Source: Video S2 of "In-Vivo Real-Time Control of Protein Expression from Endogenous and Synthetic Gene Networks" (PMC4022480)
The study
The authors built a computer-run platform (microfluidic chip, time-lapse microscope, motorized syringes) that measures a fluorescent protein in growing budding yeast and chooses which sugar to give them.

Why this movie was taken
It records a set-point test on yeast carrying IRMA, a synthetic five-gene network switched on by galactose and off by glucose. The reporter is Cbf1-GFP. The caption cites Figure 9 (decreasing reference), but the main text and the flat reference in the plot point to Figure 7 (set point). Top left: GFP fluorescence of cells in a monolayer trap, with clock. Top right: cell count. Bottom left: reference (blue), measured population fluorescence (green) and control input (dark red in the frames, black in the caption; high = galactose, low = glucose). Bottom right: histogram of cell fluorescence. Before t = 0 is a calibration phase in galactose; control starts at 0. Images every 5 min, from -175 to 1995 min. Plots are labelled nd007. No scale bar.

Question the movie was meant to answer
How does the population's average fluorescence compare with a fixed target over time under automatic sugar switching, and how do cell number and cell-to-cell spread behave?

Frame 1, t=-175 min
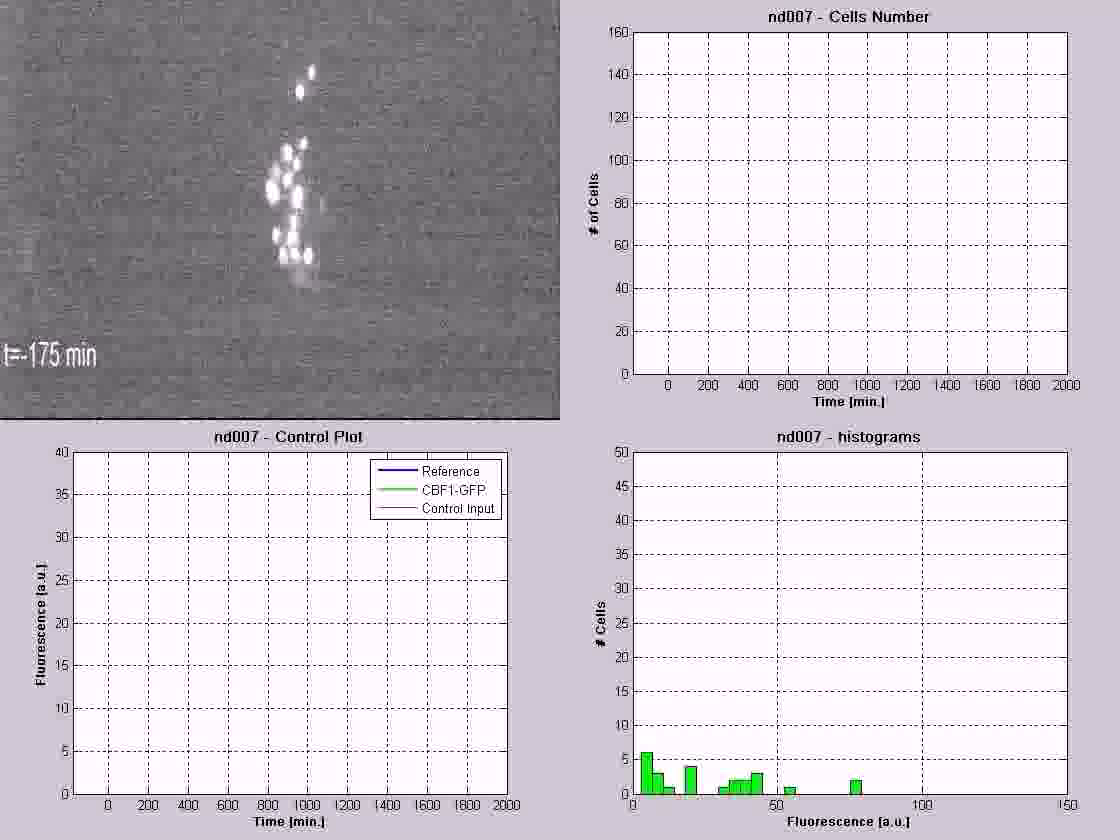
These budding yeast carry IRMA, a synthetic loop of transcription factors. From earlier work, Cbf1 activates GAL4, Gal4 activates SWI5, and Swi5 activates CBF1 through the slow HO promoter, with a lag of roughly 100 min. Swi5 also drives Ash1, which represses CBF1, and Gal80, which blocks Gal4. Galactose relieves the Gal80 block, so the loop turns on; glucose shuts off Gal4-driven transcription. Cbf1-GFP therefore reports the output late, and after shut-off it can fall only as the protein is degraded and diluted by growth and division. The experiment asks whether switching sugars can hold the population mean at a target despite that delay, given that every cell receives the same sugar and none is corrected individually.

At -175 min the cells are in the galactose calibration phase, and the network is already on in much of a small founder colony. About 25 objects enter the histogram, and most visible cells are bright with Cbf1-GFP. Expression is very uneven, from about 5 to nearly 80 units, with a low group and a broader high one. This probably reflects noisy promoter firing and differences in cell age or cycle stage, though dim or poorly segmented objects could inflate the low group. Control has not begun, and no time trace exists yet.

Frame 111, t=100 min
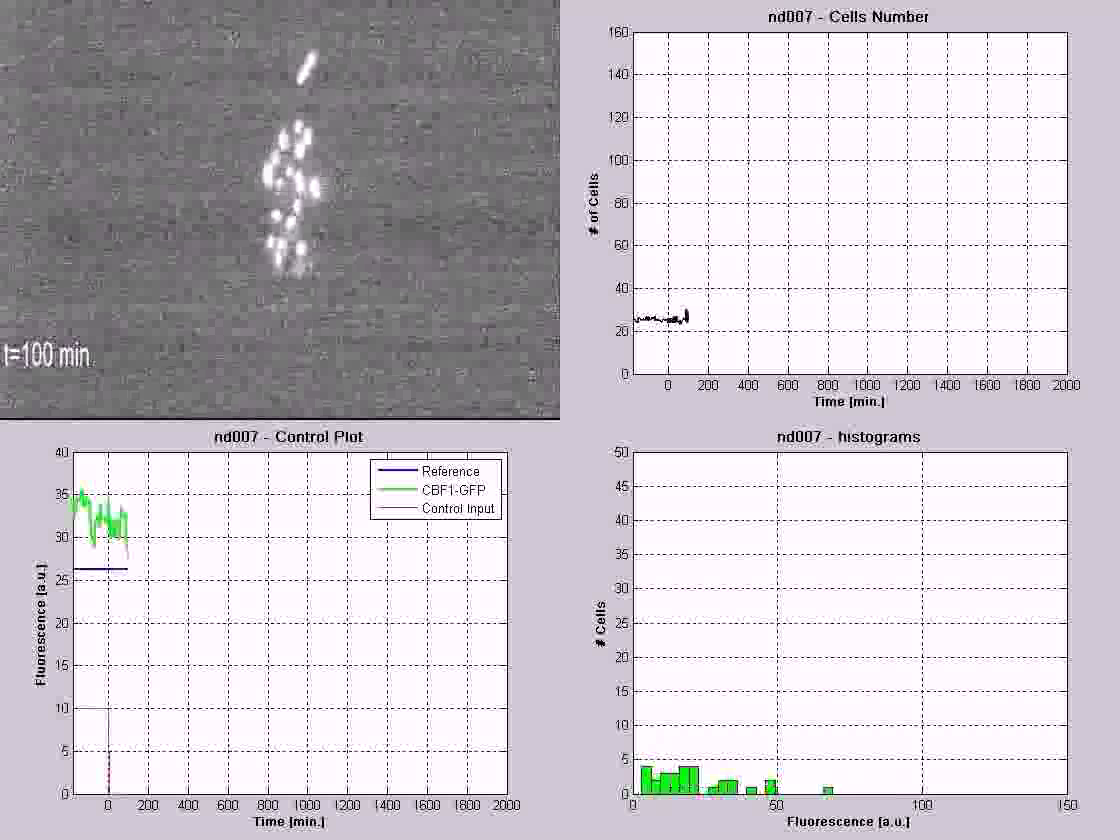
The controller has withdrawn galactose, but the cells' Cbf1-GFP responds slowly. In galactose the population mean hovered between about 29 and 36, above the target near 26. At 0 min the input dropped to glucose, which should let Gal80 block Gal4 again. Even so, the mean stayed mostly at 30 to 33 for most of the next 100 min, falling to about 28 only at the end. That fits the known lag: Swi5 and existing Cbf1 transcripts probably had to run down first. The latest dip still needs confirming, because with so few cells the mean has already swung almost as low and recovered.

Cell number stayed near 25 for over four hours, so growth apparently gave little dilution, and Cbf1-GFP loss would then depend more on degradation. The late rise to about 30 could be new buds or altered segmentation. More objects now sit at 10 to 22 units, which could mean cells dimming or newly counted dim objects. A few remain bright, so the same sugar has not made the cells uniform.

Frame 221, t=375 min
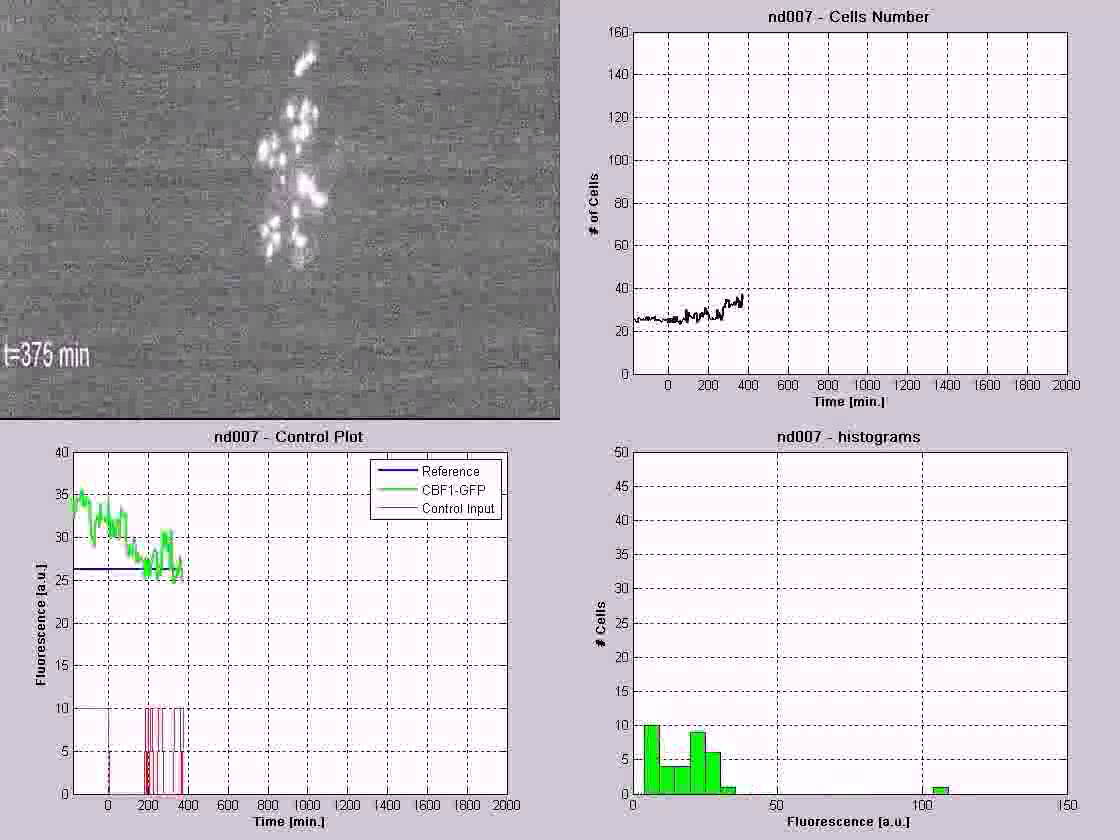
The glucose shut-off has now worked through the loop, and the controller has switched to dosing galactose in short pulses. The decline continued, so the late dip in the last note was real: mean Cbf1-GFP reached the target near 26 by about 180 min, and pulsing began then. Since then it has ranged from about 25 to 31. The rise near 285 min could be the delayed response to the first pulses, but it ended too abruptly for protein loss alone and coincided with a few very bright objects, so sampling or segmentation probably contributes.

The count has risen from about 28 to 35, so growth may now add slow dilution. Most objects once at 30 to 50 units are gone, leaving groups near 5 to 9 and 20 to 30; the dim group may include new buds. The median object has fallen from about 24 early in glucose to about 17, so the typical cell is dimmer than the mean at target suggests.

One outlier has brightened from about 70 to 105 units. Over the same period a touching pair of cells in the colony's middle has become its brightest body, so the outlier is probably one of these cells, or both counted as one. It escapes the control that the other cells follow, perhaps because it is arrested, or dying and autofluorescent.

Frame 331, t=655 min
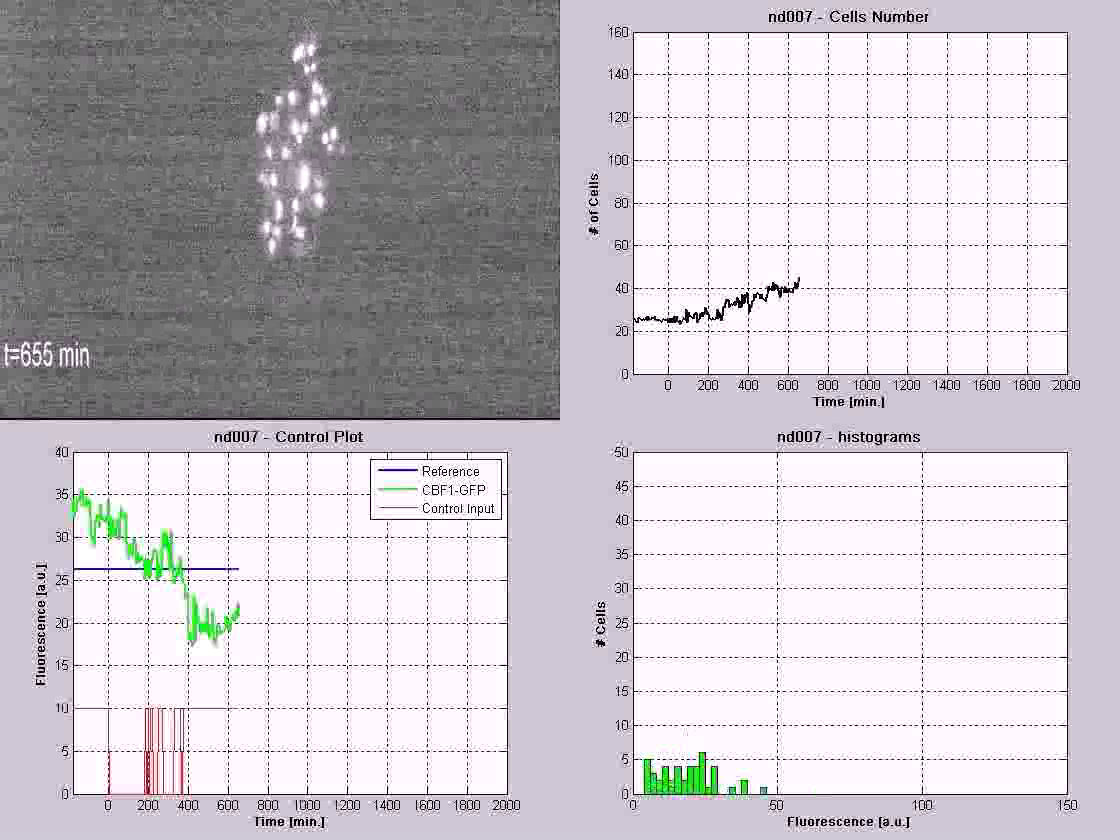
The typical cell has dimmed only a little further, so much of the abrupt undershoot in the mean is probably not a change in the loop. Mean Cbf1-GFP fell from about 26 to 18 by 420 min, and its steep part, near 395 min, came as the brightest object, near 119 units, left the count. That object flickered back at about 92, 63 and 72 units before 520 min, although the bright cell body in the colony's middle stayed visible. Protein cannot vanish and return within minutes, so intermittent segmentation of that body probably explains much of the step. The median object barely moved, from about 16 or 17 before the fall to 15 or 16 by 600 min: the loop was already running low, probably because the earlier galactose pulses did not sustain enough Gal4 activity.

The controller, which reads only the mean, has kept galactose on almost continuously since about 380 min. Even so, the mean stayed mostly at 18 to 21 until about 600 min, reaching only about 22 now, with the median near 17 or 18. This weak recovery is slower than the expected 100 min, perhaps because Gal4, Swi5 and then Cbf1 had to rebuild from low levels.

The count has reached about 44, so slow growth continues. Most objects span 4 to 29 units, and a few at 34 to 47 have reappeared, suggesting uneven reactivation.

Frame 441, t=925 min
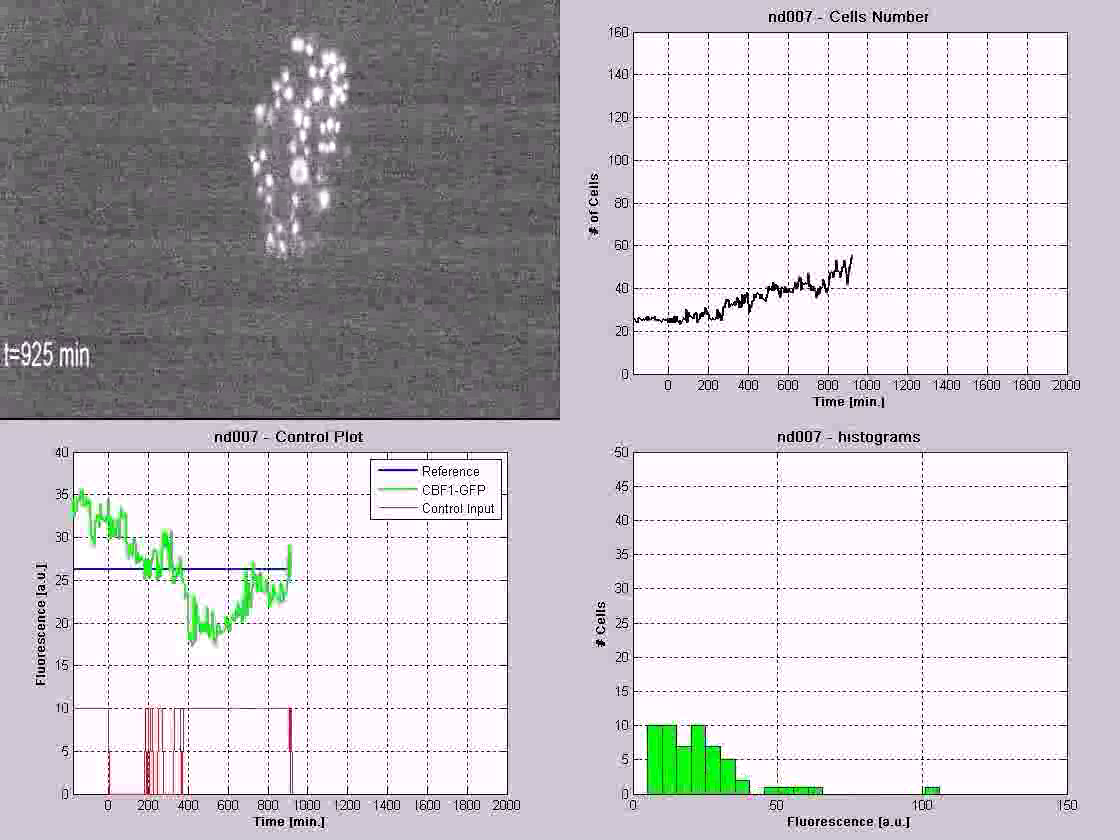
With galactose supplied almost without a break, the mean climbs back to target, but much of the climb comes from a few very bright cells rather than a shared recovery of IRMA. Mean Cbf1-GFP rose from about 22 to 26-27 by roughly 725 min, sagged to 22-25, then jumped to about 29 near 910 min, prompting the first switches to glucose since about 380 min. The first rise steepened as an object of about 75 to 100 units re-entered the count at 675 to 690 min. The median object stayed near 16 to 18, and the upper quartile rose only from about 23 to 25-27. Over 500 min of galactose has not restored the 29-36 of calibration; growth, with the count now just over 50, probably dilutes Cbf1-GFP and adds dim new buds.

Some cells abruptly lose the compact Cbf1-GFP pattern. At 660 min a cell in the colony's middle lit up across its whole body around a darker interior within one 5-min interval, then faded by about 700 min. At 715 min more than one cell did so; the one at the same mid-colony site stayed bright and matches an object near 90-105 units, while another faded over about an hour. A further cell flared from about 895 to 915 min, as the mean jumped. HO-driven synthesis is too slow for this. Probably nuclear protein spread through failing cells, or dying cells became autofluorescent, though a focus change could contribute.

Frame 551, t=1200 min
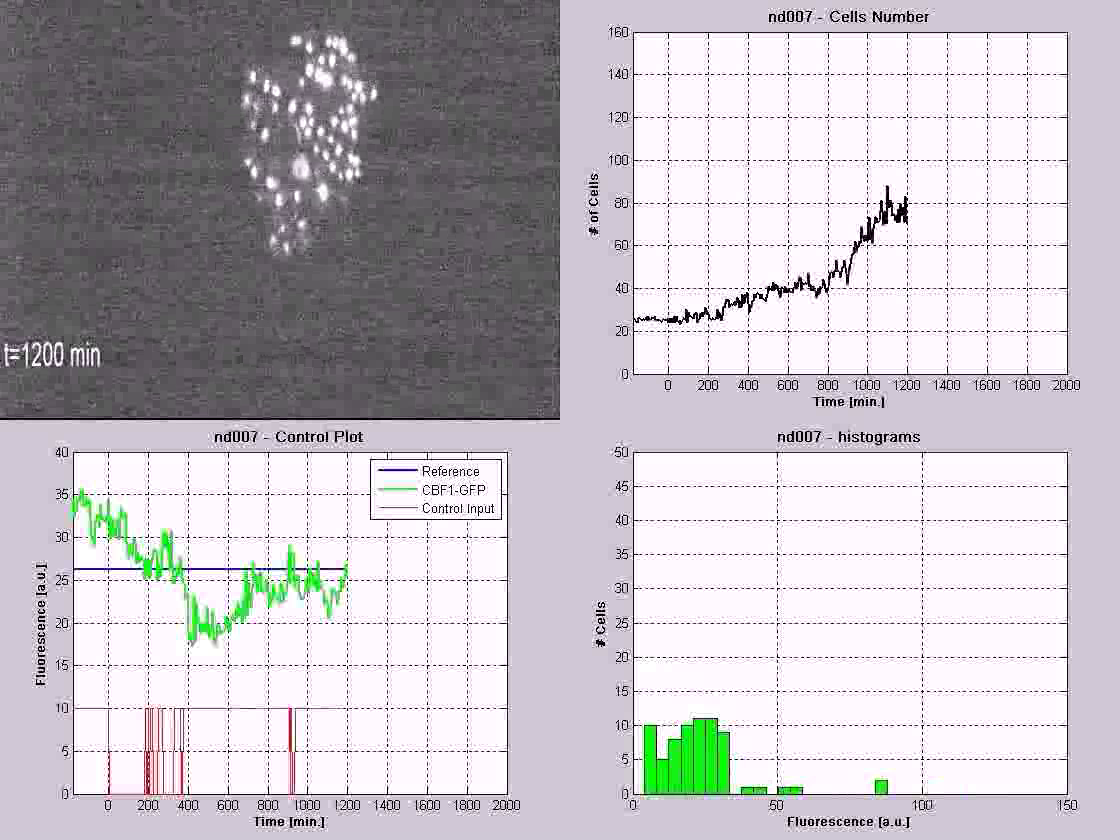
Faster division now works against IRMA, so the cells make enough Cbf1-GFP to approach the target but not to stay above it. The jump to 29 collapsed too quickly for the brief glucose pulses to explain; it ended as the flared cell faded. Galactose has been continuous since about 940 min, yet the mean mostly held at 23 to 27, dipped to about 21 near 1120 min, then climbed back to about 27.

The count rose from about 55 to 70-83, a doubling over roughly 400 min since 800 min, with growth mainly in the upper, wider part of the colony. Dilution and dim new buds probably hold the mean down. The sharp dip, however, coincides with the large bright cell dropping out of the count: no object above about 45 units was counted from 1105 to 1120 min although that cell stayed plainly visible, and the mean recovered as an object near 120 was counted again at 1130 min.

The typical cell does recover slightly. By 1200 min the median object has risen from about 16 to 20 and more objects sit at 20 to 33, so sustained galactose is probably rebuilding the loop in many cells. The large bright cell persists without obvious division, consistent with arrest or death.

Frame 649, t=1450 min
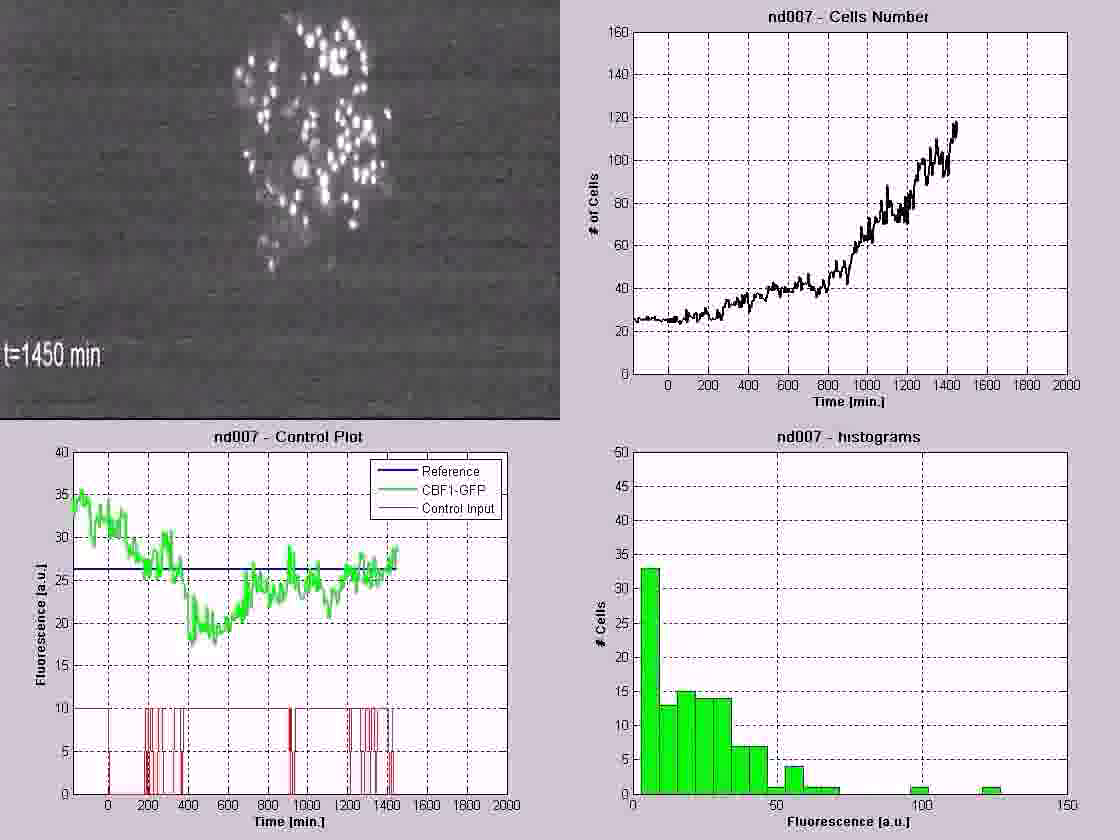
IRMA now holds its average near the target: mean Cbf1-GFP has mostly stayed at 24 to 28, reaching about 28 to 29 by 1450 min. The controller no longer needs uninterrupted galactose and inserts short glucose periods near 1200, 1270 to 1350 and 1410 to 1430 min. Because the loop responds slowly, these probably trim Gal4 activity without letting Swi5 and Cbf1 run down as in the first long glucose period.

The count rose from about 75 to 115 while the mean held and the median object stayed near 19 or 20, so synthesis now keeps pace with dilution; growth alone was too simple an explanation for the earlier shortfall.

Dim cells keep accumulating beside bright ones. The fraction below 10 units has risen from about 23% to 30%, while a tail reaches about 70. Some dim objects may be young daughters, with HO perhaps slower to fire after birth. Cells at the colony's lower tip are different: that end held bright founders at the start and has faded progressively in place, so those cells have probably shut down or are failing. Two objects near 97 and 125 also remain, one probably the persistent large cell, and they keep the mean above the typical cell.

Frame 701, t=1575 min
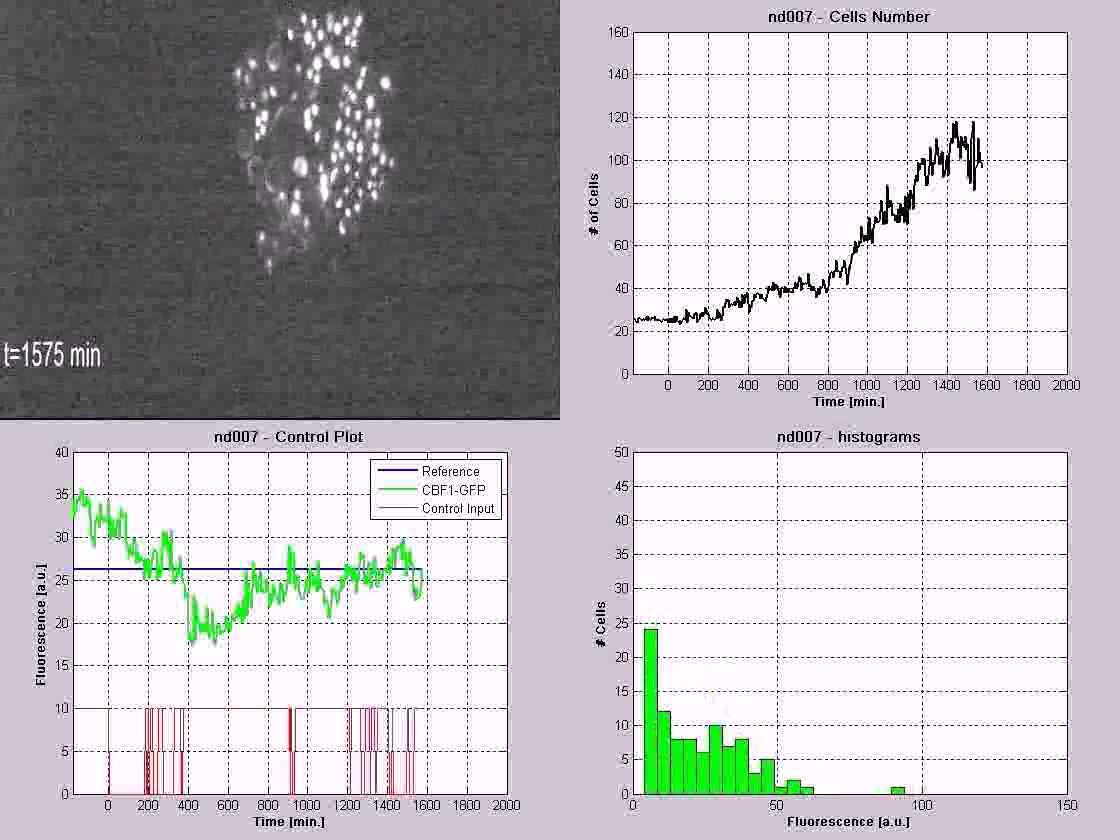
IRMA's mean has crossed its target in both directions, but the typical cell has changed little so far. Mean Cbf1-GFP reached about 30 near 1485 min, then fell to about 23 by 1540 to 1560 min, and now lies at roughly 23 to 26. The earlier glucose periods could contribute through the delayed loss of Gal4 and Swi5 activity; the most recent switches, at 1500 to 1540 min, are probably too late to be the main cause.

The histogram gives only weak support for a shared decline. Its middle half shifted from about 8-32 to 8-31 units and its median from about 21 to 20, while the brightest object dropped from 120-135 to about 85-95 after 1515 min, as the mean began to fall. The swing therefore probably exaggerates what most cells did.

The count stopped rising, swinging between about 86 and 118 while the colony barely changed, so its abrupt drops are probably detection errors. Many cells show compact bright spots, consistent with nuclear Cbf1-GFP, beside larger, dim, ring-like cells. At least one ring, at the colony's edge, appeared only in the last few images, so such rings may mark cells whose signal has spread as they fail rather than stably inactive loops. The same sugar still leaves the cells unequal.

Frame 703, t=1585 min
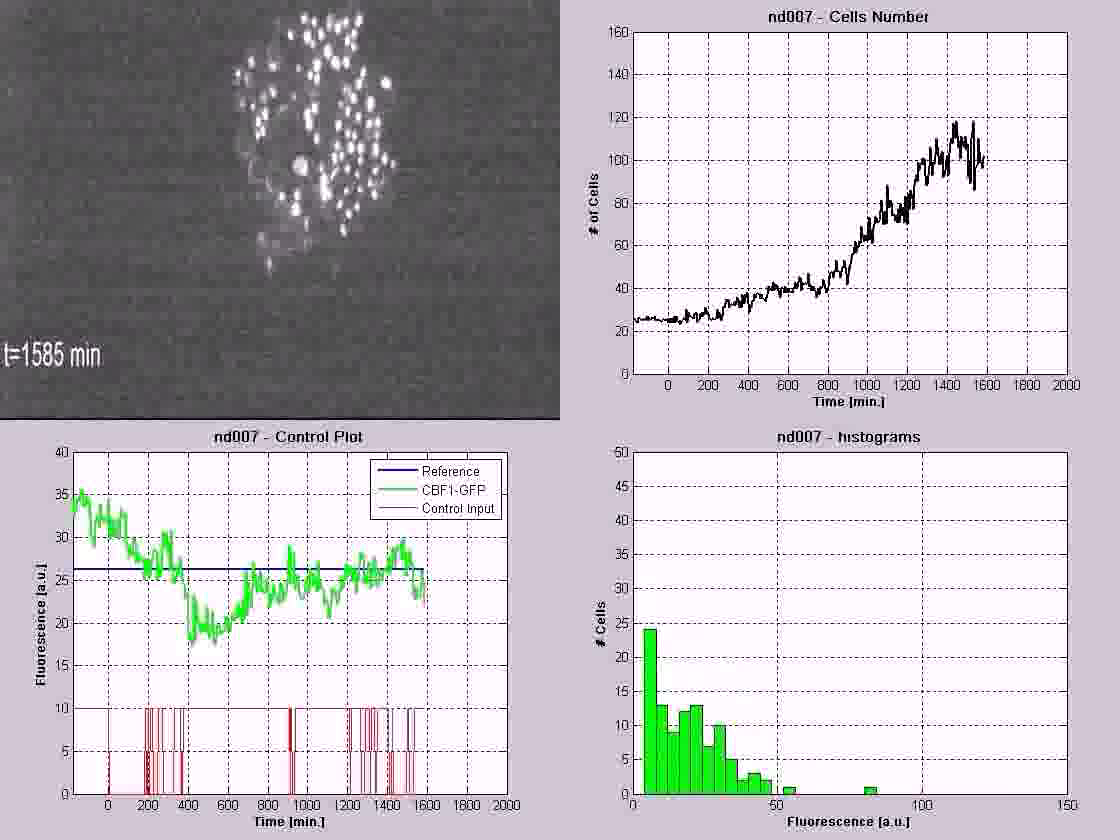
IRMA shows no clear new regulatory response in these 10 min. Mean Cbf1-GFP stays below target, in the same low range of roughly 22 to 26, and the controller keeps supplying the galactose it restored near 1540 min. Only about 45 min of galactose is too short, given the loop's lag of roughly 100 min, for Gal4 to have rebuilt Swi5 and then Cbf1. The cells are probably still showing the effect of the earlier glucose periods.

The distribution did shift: objects above about 40 units fell from roughly a dozen to eight, while more now sit at 18 to 25. However, the brightest object also dropped, from about 92 to 83. If it is the large, apparently non-dividing cell, a similar proportional loss there points to focus or measurement variation rather than coordinated Cbf1-GFP degradation.

The count stays near 100 and most cells keep their places, so dilution by growth cannot explain the shift.

